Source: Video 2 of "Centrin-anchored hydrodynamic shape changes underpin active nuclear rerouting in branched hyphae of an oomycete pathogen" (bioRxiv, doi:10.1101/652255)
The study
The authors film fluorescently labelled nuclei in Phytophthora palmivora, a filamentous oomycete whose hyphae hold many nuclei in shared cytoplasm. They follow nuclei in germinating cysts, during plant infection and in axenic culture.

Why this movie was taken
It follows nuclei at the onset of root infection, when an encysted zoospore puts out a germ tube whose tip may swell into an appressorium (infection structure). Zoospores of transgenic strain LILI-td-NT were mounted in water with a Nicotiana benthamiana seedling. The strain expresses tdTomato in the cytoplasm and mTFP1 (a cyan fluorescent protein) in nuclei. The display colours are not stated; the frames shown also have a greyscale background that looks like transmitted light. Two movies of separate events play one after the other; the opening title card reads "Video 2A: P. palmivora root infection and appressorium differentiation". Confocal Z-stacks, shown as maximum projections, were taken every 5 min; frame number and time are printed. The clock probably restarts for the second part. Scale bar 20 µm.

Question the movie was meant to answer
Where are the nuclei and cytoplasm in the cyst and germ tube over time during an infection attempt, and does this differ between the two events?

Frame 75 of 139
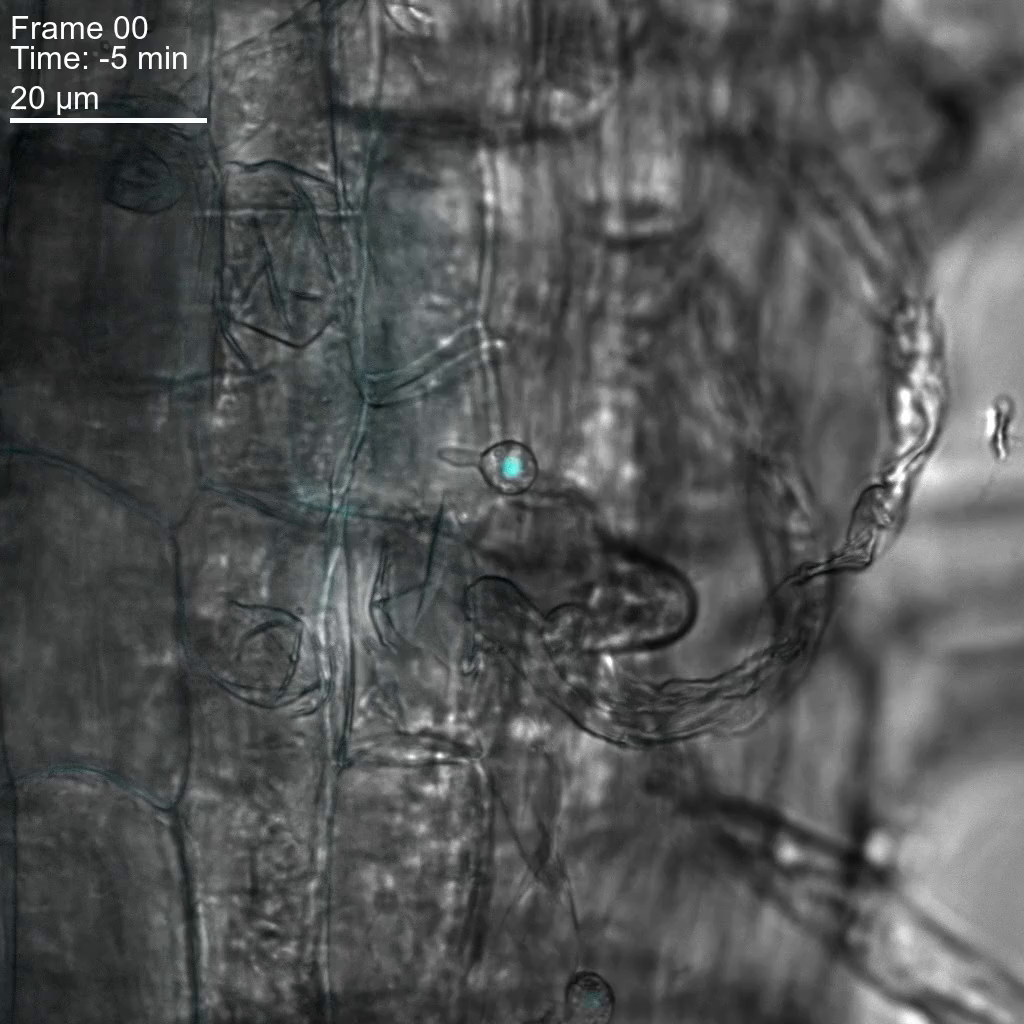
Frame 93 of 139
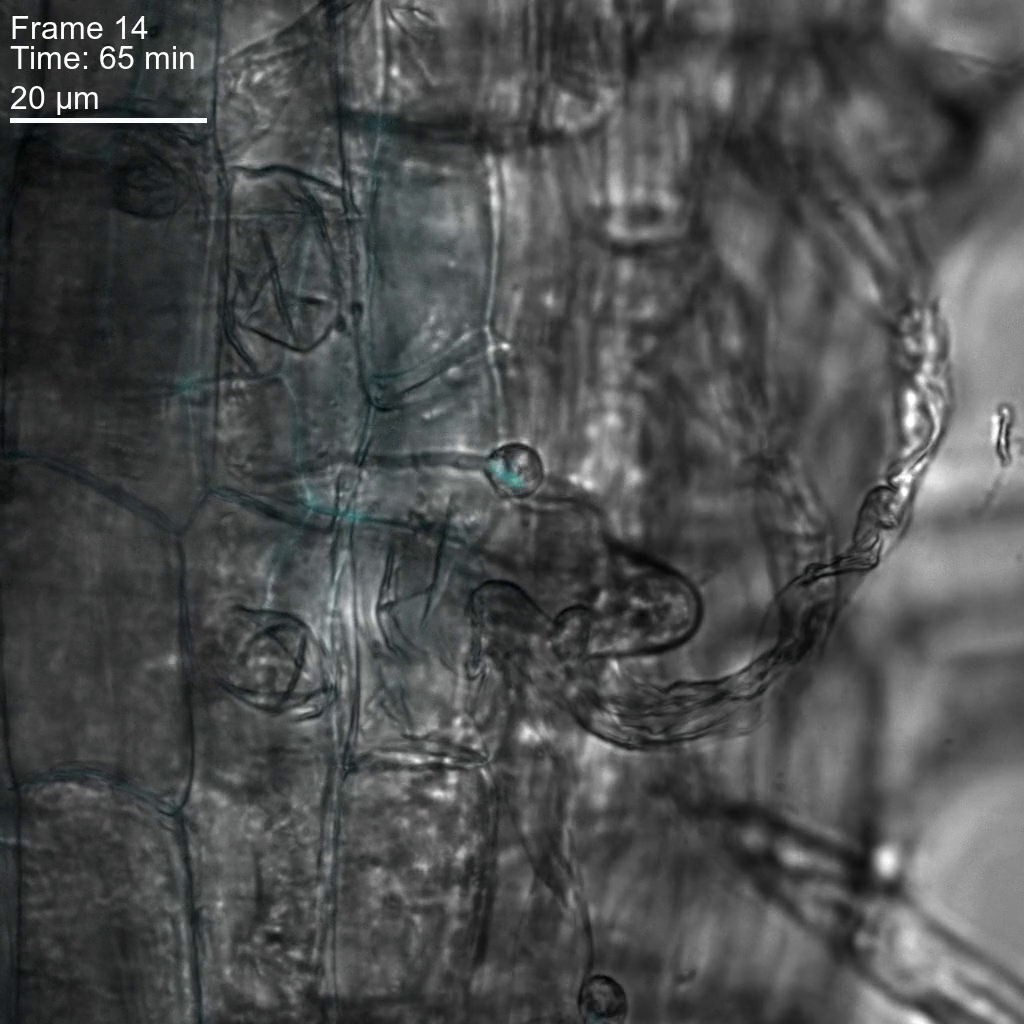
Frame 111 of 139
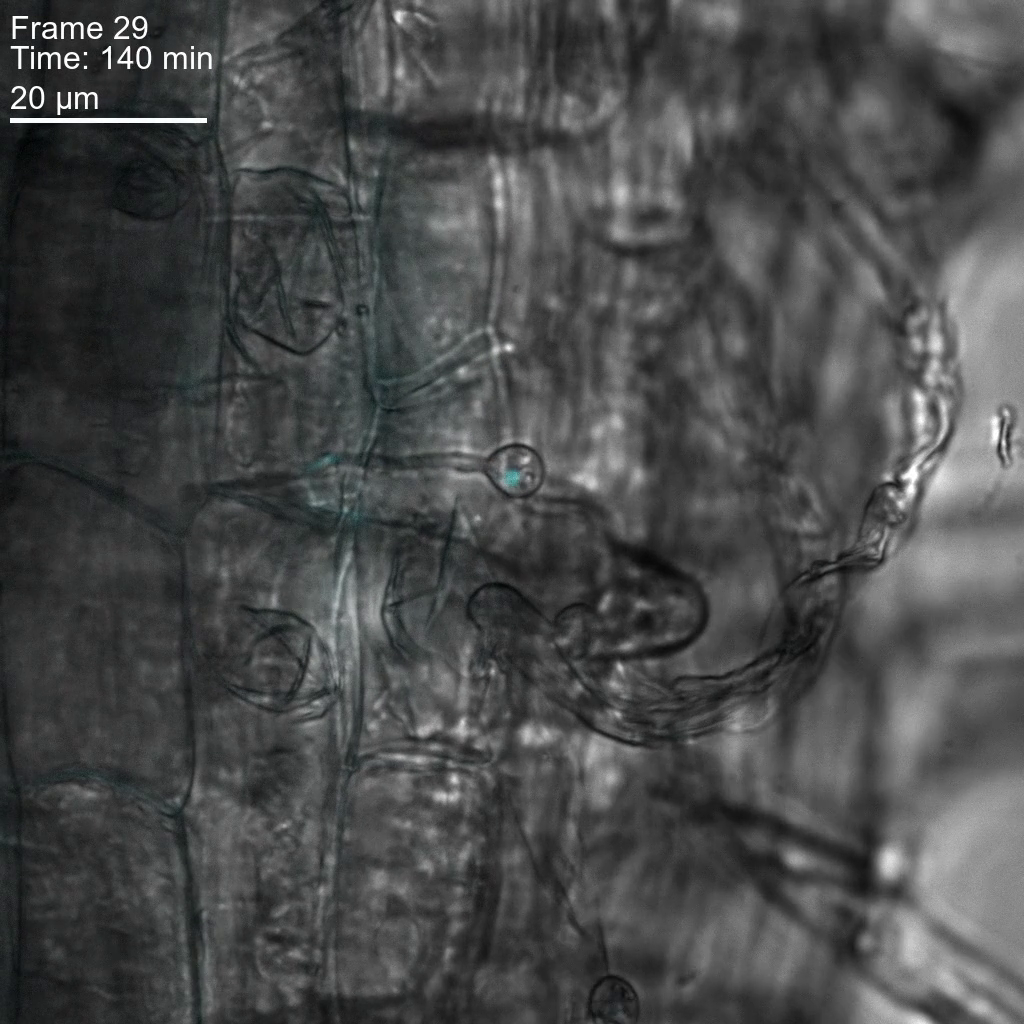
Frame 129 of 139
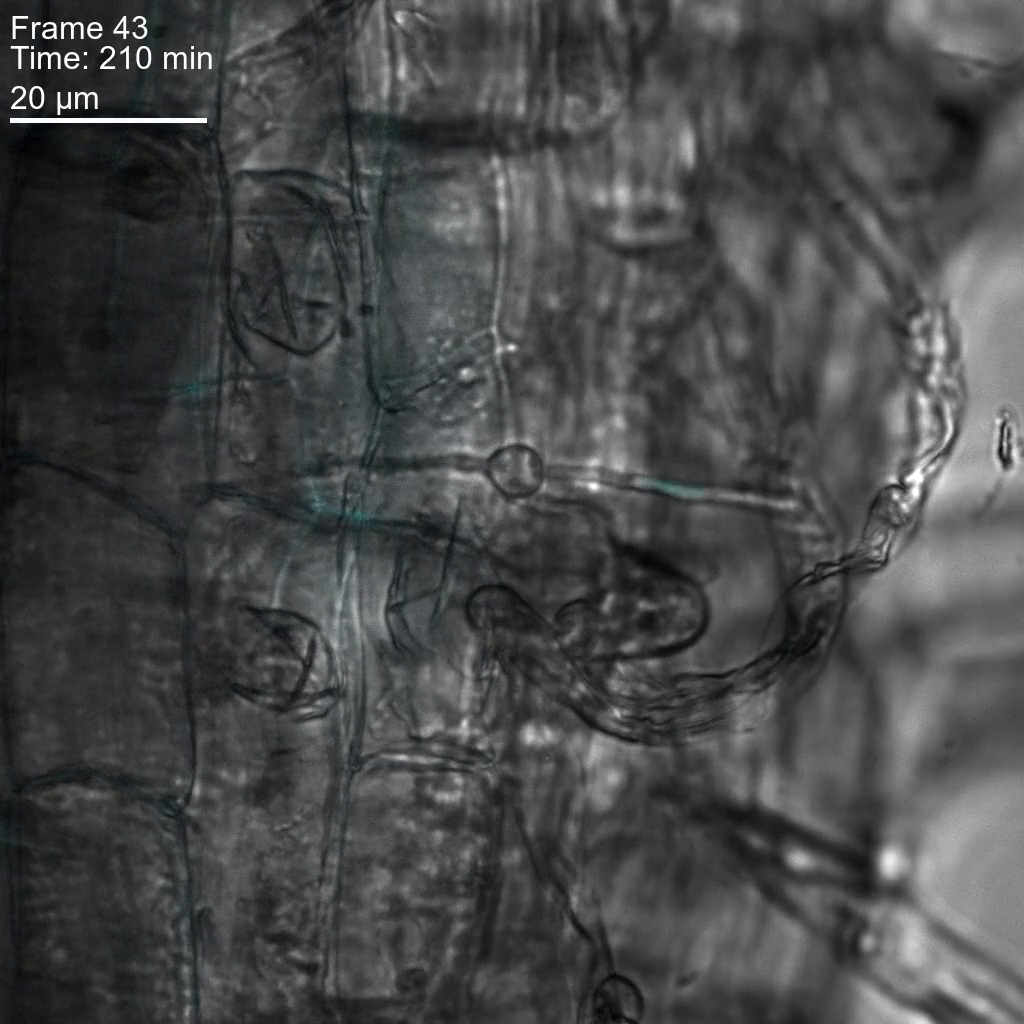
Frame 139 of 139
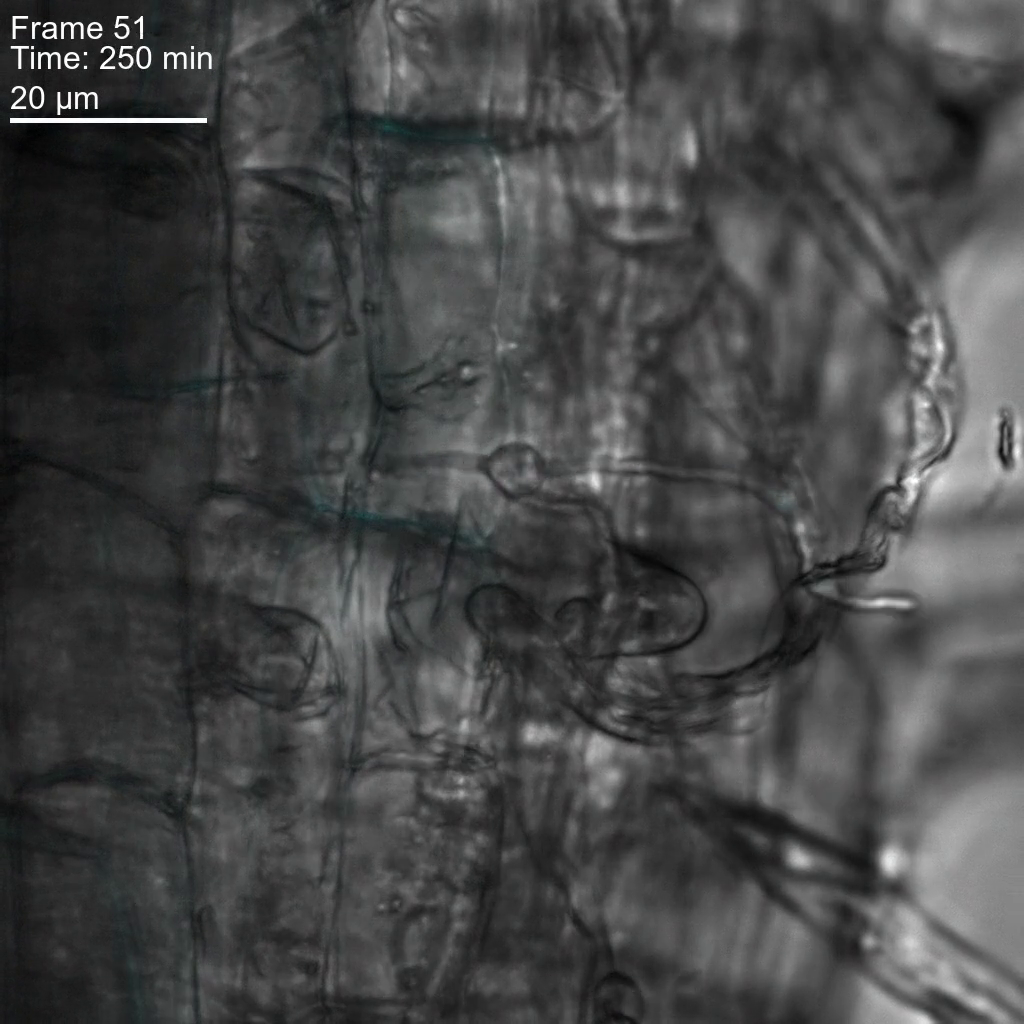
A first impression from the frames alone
One daughter nucleus stays in the cyst after division and later supplies a second germ tube at the opposite pole. Seen: the single cyst nucleus becomes a bar at 65 min. By 85-90 min there is a strand in the first tube and a compact nucleus still in the cyst. A second tube emerges opposite by about 155-160 min, the cyst nucleus lies on that side at 170 min, and by 200 min it is a strand inside the new tube. Inference: division before departure leaves the cyst with a nucleus for another attempt, and the cell reverses its growth axis when the first tube stops. The purpose is a guess, because a similar split is reported in the study's cysts germinating without infection, so retention may be the default.

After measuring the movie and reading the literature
Cyst keeps a nucleus for second germ tube
In the one filmed Phytophthora cyst that failed to form an infection structure, a nucleus stayed in the cyst and later moved into a new tube on the opposite side, which is real but is exactly what the source paper reports and draws in its Figure 2B.

What cannot be decided comes first. Whether a stalled first tube causes the second, and whether the kept nucleus is needed for it, would take ablation, many cysts and the original stacks. The movie offers one cyst.

In that cyst the events are real. The nucleus lengthens inside the cyst to 4.4 µm at 65 min, and cyst signal falls from 22.3k to 10.0k by 75 min. From 85 min a stretched nucleus lies in the first tube while a compact one remains in the cyst. That they are sisters is inferred: the signal was already declining before division, the separation was not filmed, and the strand first appears at a focus jump. A second tube is absent at 150 min and present at 155 min on the other side. The cyst nucleus moves to that side, stays in the cyst to 190 min and is in the tube by 200 min, leaving the cyst at background. The tube leads and the nucleus follows by 35-40 min. A faint spot returns to the cyst from 225 min, again with a refocus.

The interpretation is partly supported. A daughter stays in or at the neck of the cyst after the first division in 4 of 4 germlings without a scored appressorium, this one and three in Movie 1, and in 0 of 1 appressorial cyst of Video 2A. Retention is therefore probably the default rather than a response to failure, as the first reader suspected. The opposite-pole tube is seen in 1 of 4. One Movie 1 germling has a swollen tip and may not be a clean control.

The finding is in the source paper. Text and Figure 2B give the resident nucleus, the opposite tube, its entry, the other nucleus's retreat and their spacing; the mBio version repeats and discusses it. The supplement adds only the set-up. What remains is small: emergence at 155 min rather than three hours, and an elongated nucleus in the cyst rather than the tube.

A side observation I did not find described concerns 1 of 3 Movie 1 germlings. The tdTomato link between tip and cyst falls from 55 to background near 195 min while both parts stay bright and a neighbouring tube is unchanged. Each part keeps a nucleus and grows. In P. infestans the part behind a plug was reported to lack a nucleus. A bridge lost out of depth is not excluded. Low interest overall.

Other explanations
1. Retention is a reserve held for another infection attempt (first reader's and paper's framing), about 20%. For: in 1 cyst it was so used, and 2A kept none. Against: retention is also seen in 3 of 3 Movie 1 germlings, which the authors call exploratory. Limit: the lower Movie 1 germling has a swollen tip at 60-85 min before growing thin again, so it may itself be a failed appressorium and is not a clean no-infection control.
2. The second-tube nucleus is not the cyst nucleus, about 2%. Against: it is followed at each 5 min step to the exit side and into the tube, while Figure 2B still shows the other nucleus in the first tube.
3. The first-tube strand is not a sister (neighbour or autofluorescence), about 3%. For: separation unseen and focus jump at first sight. Against: cyst signal halves first; strand travels along the tube.
4. Signal loss is only focus or bleaching, about 5%. For: decline before 65 min. Against: a second body appears.

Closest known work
PMC6775453 (opened), the published mBio version: same event, figure and conclusion, with the Discussion saying that failure to differentiate an appressorium triggered rerouting of nuclei into additional attempts. Nothing in the finding is left as new beyond minor timing and the place of the elongated nucleus. PMC5306229 (opened): P. infestans germ tubes empty their base and seal it with plugs; the cytoplasm left behind lacked a nucleus. Same stage; differs in having no retained nucleus. It is the nearest to the side observation under novel_case. PMC2276476 (search result only): Colletotrichum mitosis and appressoria, a fungus.

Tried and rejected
Following the first-tube strand after about 175 min failed against plant autofluorescence, so N2's return rests on Figure 2B plus a faint late spot. Signal conservation as proof of division was rejected (decline before division, focus jump, display scaling). The fixed-box bridge measure was rejected for the connectivity measure. First-tube arrest could not be measured. 'Growth without infection' for all Movie 1 germlings was narrowed because of the swollen tip. Searches found nothing closer than the published version.

